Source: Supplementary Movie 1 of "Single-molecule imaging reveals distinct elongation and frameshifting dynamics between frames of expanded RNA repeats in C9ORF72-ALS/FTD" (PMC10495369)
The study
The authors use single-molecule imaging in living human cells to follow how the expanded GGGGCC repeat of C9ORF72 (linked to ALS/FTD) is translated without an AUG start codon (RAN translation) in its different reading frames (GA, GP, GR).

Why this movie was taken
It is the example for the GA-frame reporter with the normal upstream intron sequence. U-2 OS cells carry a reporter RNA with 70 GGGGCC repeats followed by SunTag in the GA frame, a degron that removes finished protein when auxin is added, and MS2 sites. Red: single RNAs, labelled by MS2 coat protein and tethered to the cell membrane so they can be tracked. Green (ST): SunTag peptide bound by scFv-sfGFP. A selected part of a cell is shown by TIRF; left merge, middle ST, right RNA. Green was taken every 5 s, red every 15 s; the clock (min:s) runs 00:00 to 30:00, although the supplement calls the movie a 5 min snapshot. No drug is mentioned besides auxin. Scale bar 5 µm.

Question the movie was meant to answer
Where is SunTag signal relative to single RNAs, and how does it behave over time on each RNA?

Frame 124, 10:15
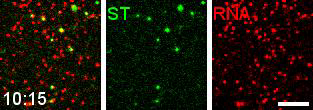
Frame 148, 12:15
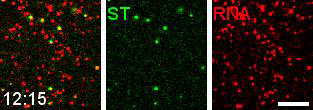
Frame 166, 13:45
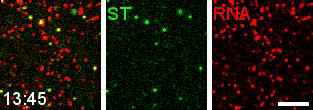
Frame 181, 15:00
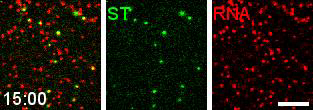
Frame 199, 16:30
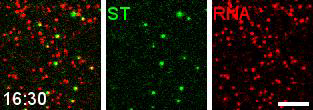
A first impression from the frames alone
A smaller first loss precedes a larger, sudden final loss of nascent peptide. Seen: SunTag falls by about a third, a quarter, nearly a half and a third. The remainder then vanishes within 5 s, about 25-55 s later, with RNA still detected at or near the place. Reasoning: the leading ribosome should carry at least as many epitopes as those behind it. In orderly run-off of two ribosomes, the first loss should be half or more, and any remainder should not be the larger part. A small first step and a large last one instead suggests that several full-length chains leave together at the end (a collided or queued group, or a shared release or clearance event), or that a less-loaded trailing ribosome drops off first. Reading joint departure as ribosome collision on the repeat RNA is a guess. The sample is four sites, and depth changes or bleaching could distort step sizes.

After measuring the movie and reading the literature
Clipped brightness distorts a two-step protein loss
Four of four RNAs do lose their new protein in two stages, but the first loss looks much smaller than the last mainly because bright spots are clipped in the movie; in unclipped pixels equal steps, as when two ribosomes finish one after the other, cannot be ruled out for any of the four.

The tests that would decide this (raw traces, calibration to single released SunTag proteins, a non-repeat reporter) cannot be run on these files. What follows concerns four RNAs in one movie.

Each nascent GA-SunTag chain can carry up to 24 fluorescent antibodies, so a finishing ribosome should remove one portion of light. The first reader saw four RNAs lose a minor part of their signal, then the larger remainder at once, and suggested that queued ribosomes leave together.

The two-stage shut-off is seen in 4 of 4: a high level, a lower level, then loss within one 5 s interval. At one site (S2) the first loss is gradual. RNA signal clearly stays at 2 of 4 places; crowding leaves the other two open.

The size comparison does not hold up. Spot centres are at the display ceiling both before and after the first loss in 4 of 4, so the brighter state is shown too dim. On the unclipped flanks the bright state is about twice the lower one, and the first step removes 0.48 of the signal (95% interval 0.42-0.53) against an apparent 0.38. A simulated clip turns a true half into a shown 0.37-0.39. All four single-site intervals include one half. Against this, three of four flank estimates are still below one half, and fixed-width fits gave values below one half in 12 of 12 cases. A mildly smaller first step therefore remains possible; a first step of one third is excluded for the group but not for S2.

The simplest account is two ribosomes finishing one after the other. That each step is one chain is inferred. Similar remainders (1609-1734) and eight other main-movie sites ending from similar levels fit it, but five further sites end from dimmer or brighter levels, and in Movie 2 six of eight GA losses start from bright, clipped levels. In two of five re-checked Movie 2 sites the RNA clearly stays. These are uncalibrated, and two close terminations would look alike.

The source paper's Fig. 1d,e plots three two-stage shut-offs; in 3 of 3, read by eye, the first step is the larger. The passages read do not discuss step size. The nearest earlier paper, PMC4889334, already shows decay in bursts on a pausing reporter and abrupt single-ribosome loss; PMC13090027 models one-protein drops. Collision or shared release on the repeat RNA is untested here and gets no support from these four sites; nothing new is established.

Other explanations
(1) Joint release of queued full chains: predicts a linear first loss near 1/3 for three chains. The pooled interval (0.42-0.53) and S1, S4 exclude 1/3; S3 barely (0.34); S2 does not (0.30-0.52). About 8%. 
(2) A less-loaded trailing ribosome drops off first: predicts a first loss somewhat below half. Mild versions fit 3 of 4 point estimates and the censored fits; not excluded. About 9%. 
(3) Depth change or bleaching makes the first step: the first drop is abrupt at S1, S3, S4, and red does not fall in step with green at S1-S3; S2's gradual decline and S4's variable red leave it open. One long-lived site (track 53-249) does not fade, but it is clipped, so this is weak evidence against bleaching. About 8%. 
(4) Loss of the RNA at the final step: unlikely at S2 and S3, undecided at S1 and S4.

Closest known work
Nearest: PMC4889334 (Yan 2016, opened). Same: membrane-tethered SunTag RNAs in U2OS; spontaneous shut-off and run-off; decay in bursts with flat intervals on the Xbp1 pausing reporter; single-ribosome rise, plateau and abrupt loss at one-protein intensity. Different: no GGGGCC repeat; the passages read make no comparison of first and last steps. 
PMC13090027 (opened): models run-off as termination events of one mature-protein intensity, one or more per frame, at low ribosome density. 
PMC12436648 (opened): ZNF598 and collided ribosomes on poly(A) SunTag RNAs; clearance of queues is slow. 
PMC6816579 (abstract only): run-off simulation. 
Left as new once clipping is considered: nothing established.

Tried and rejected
Censored Gaussian fits with fixed width: first loss 0.27-0.33 (sigma 1.45), 0.31-0.40 (1.3), 0.34-0.48 (1.15), below 0.5 in 12 of 12 and dependent on the assumed width. Free-width fits gave median 0.85 px for dim spots (noise peaks included) and 1.17 px for bright ones, so width could not be fixed. Width-independent rings were preferred because simulation recovered true losses of 20-67% within about 2 percentage points, but the choice does favour my reading. One fit run crashed. No Fig. 1d trace match was found from the track on/off times. Tracks break at frames 282/283, so losses there were not used.

